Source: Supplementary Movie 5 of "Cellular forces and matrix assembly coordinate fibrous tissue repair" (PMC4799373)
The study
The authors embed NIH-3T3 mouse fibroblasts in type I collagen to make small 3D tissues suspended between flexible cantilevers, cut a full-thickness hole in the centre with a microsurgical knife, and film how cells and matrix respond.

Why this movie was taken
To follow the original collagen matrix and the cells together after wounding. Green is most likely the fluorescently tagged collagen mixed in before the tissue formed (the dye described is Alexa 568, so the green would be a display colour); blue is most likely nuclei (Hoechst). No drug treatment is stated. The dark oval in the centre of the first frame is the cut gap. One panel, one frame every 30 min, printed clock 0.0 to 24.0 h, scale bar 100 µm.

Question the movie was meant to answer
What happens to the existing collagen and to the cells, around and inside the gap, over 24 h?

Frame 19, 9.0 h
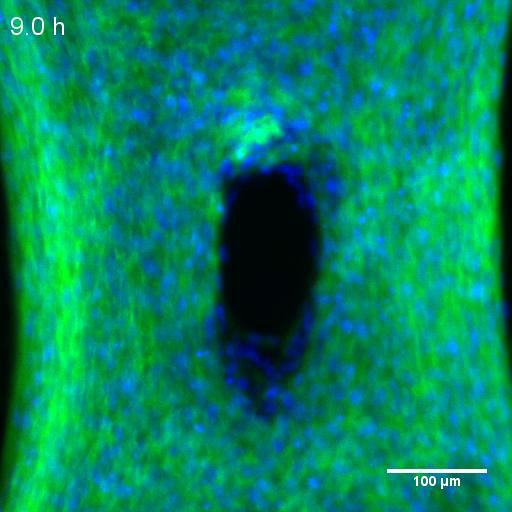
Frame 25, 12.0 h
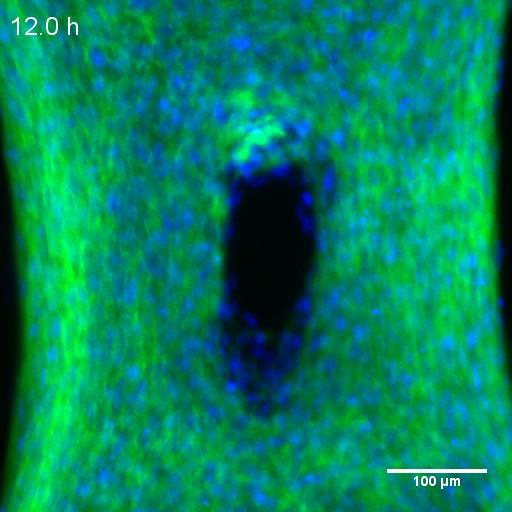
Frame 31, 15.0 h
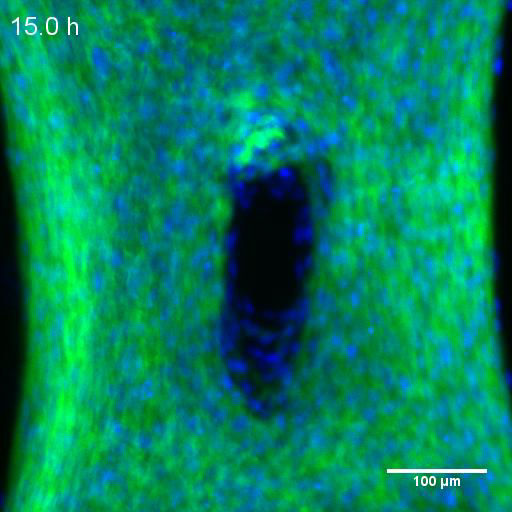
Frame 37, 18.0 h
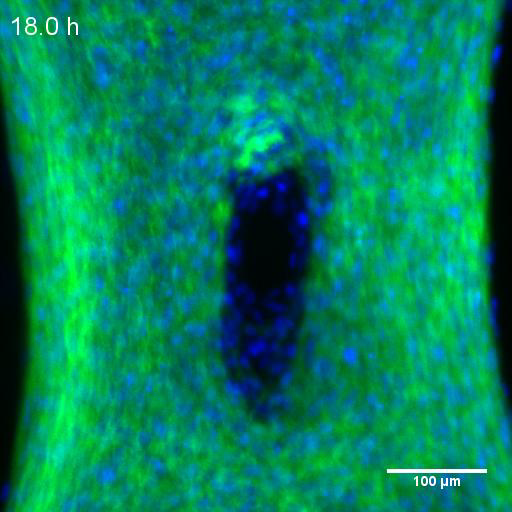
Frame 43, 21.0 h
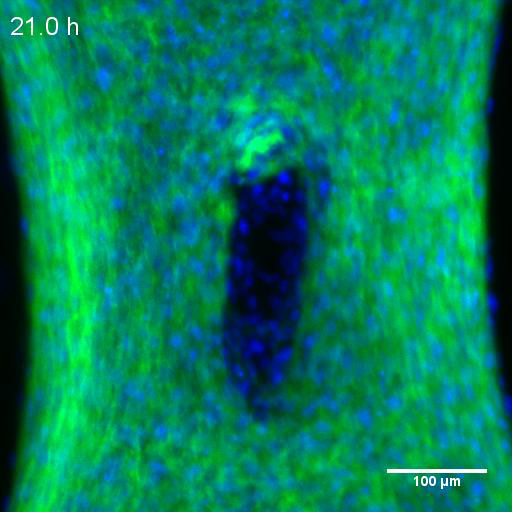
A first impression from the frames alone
Closure seems to pause at about 9-12 h, then the edge advances at a nearly constant average speed. Treating the noted sizes as ellipses, area lost divided by mean perimeter gives roughly 1.7 µm/h at 9-12 h, then about 4 µm/h at 12-15, 15-18 and 18-21 h. The pause matches the time when nuclei at the collagen-poor end fill in behind the front and the old strand stops moving toward that end. Inference: cells may need to consolidate, or to build support beyond the last old fibre, before advancing again. A steady speed afterwards fits crawling or matrix assembly limited per unit of edge better than edge tension alone, which would be expected to speed up as the hole tightens.

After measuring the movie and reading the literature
Wound closure stalled briefly with its surrounding tissue
In this one wounded tissue the hole nearly stopped shrinking at about 7.5-9 h, not 9-12 h, just when the collagen on both sides stopped drawing inward; two of three comparable tissues did not stall, and the cause is untested.

No test available here can settle the cause of the pause: tension, temperature and fibronectin were not recorded with this tissue. Two of three comparable tissues do not show it.

The first reader proposed that closure pauses at 9-12 h while cells consolidate at the end of the old collagen, then proceeds at a steady speed. A pause exists, but it is earlier, shorter and not confined to the cell front.

I outlined the cell-free hole in all 49 frames with 14 settings. Area loss fell from about 1950 µm2/h at 3-7 h to 424 (345-504) at 7.5-9 h, then returned to 1263 at 9-10.5 h. Edge speed was about 1 µm/h in the pause, 2.7 at 9-12 h, 3.1 and 2.9 in the next two windows, and 4.6 at 18-21 h. That late rise meets the reader's own refutation test. Even so, constant area loss and constant edge speed fit 9-20 h equally well, so these curves cannot tell crawling from edge tension.

The hole in the old collagen stopped shrinking too. With translation removed, side-to-side shortening of the surrounding tissue fell from 1.07 %/h at 6 h to 0.01±0.03 at 8.5 h and recovered to 0.91 at 11 h; nuclei agree. Cells do fill in behind the lower front at that time, but that would not stop distant collagen.

Several results limit the claim. Shortening along the long axis did not stall, the right outer edge kept moving, and shallower dips recurred at 12 and 16.5 h. The whole field also drifted during two low-convergence periods, so a temperature or stage disturbance remains possible. Movie 3's 3D tissue slowed at a similar time but recovered only partly; Movies 1 and 4 kept contracting. The aphidicolin movie and the fibronectin movie could not be measured.

The paper describes contraction dominating the first 10 h, then fibronectin scaffolding, with a tension overshoot. It reports a constant area rate; Fig. 1g and Supplementary Fig. 5b show no pause. A later paper in this model finds linear closure at 6-16 h. The nearest stop-and-go account is a different 3D wound model with 'relatively stagnant' edges for a day.

What remains is one tissue in which hole and surrounding matrix stalled together for about 1.5-2 h. It is mainly a caution that averaged, 2-hourly closure curves can hide irregular closure in a single tissue.

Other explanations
1) Culture or stage disturbance, such as a temperature change (about 35%). For: the whole field translates about 2.4 px at 8-9.5 h and about 2.2 px at 15-16.5 h, both times of low convergence; green convergence and vertical drift anticorrelate (Spearman -0.48, nominal p 0.003, overlapping windows so overstated). Against: nuclei channel -0.15 (p 0.38); the strain fit removes translation and still shows the stall; focus flat. Drift could still accompany a change in contractility. 
2) First reader's: cells consolidate, or build support beyond the last strand, before advancing (about 10%). For: the lower front reaches the old strand and cells fill in behind it; the lowest edge stays near y 353-367 px at 7-9.5 h. Against: both sides and distant collagen stall too. 
3) Segmentation noise (<5%): two channels, 14 settings and texture tracking agree. 
4) Crawling or per-edge assembly versus edge tension later: not decidable. Speed rises at 18-21 h, meeting the first reader's own refutation test, but constant area rate fits equally and a rise does not prove tension.

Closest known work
PMC4799373 (source, opened): same movie; contraction then fibronectin scaffolding; constant area rate, no stall. 
PMC10017124 (opened, passages): same 3T3 microtissue model; rate linear at 6-16 h, n=4 per injury mode; no pause in means. 
PMC7817247 (opened, passages): nearest to stop-and-go; knife wounds in endothelial/fibroblast tissue shrink on day 1, edges 'relatively stagnant' on days 1-2, then cells fill on a provisional matrix; different cells, fibrin matrix, day-long scale. 
PMC4309897 (opened, passages): keratinocyte purse-string gaps; slow then fast phase, intermittent relaxation; different mechanism and tissue. 
Left as new: a roughly 1.5-2 h stall shared by the hole and the surrounding collagen, in one 3T3 tissue.

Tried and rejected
Pause at 9-12 h: rejected (2.70 µm/h). Constant ~4 µm/h at 12-21 h: rejected (3.07, 2.86, 4.63). Pause confined to the edge or the strand end: rejected. Focus, brightness, duplicate frames: rejected. Pure drift: rejected by the translation-removed strain fit; a physical disturbance of contractility is not rejected. A stall at a fixed stage in all tissues: rejected, 2 of 3 replicates lack it. Area versus radius law: inconclusive. Raw contour perimeter was noisy, so ellipse perimeter was used. Aphidicolin-movie segmentation failed twice. Seven literature searches, open-access only, found no report of this stall.

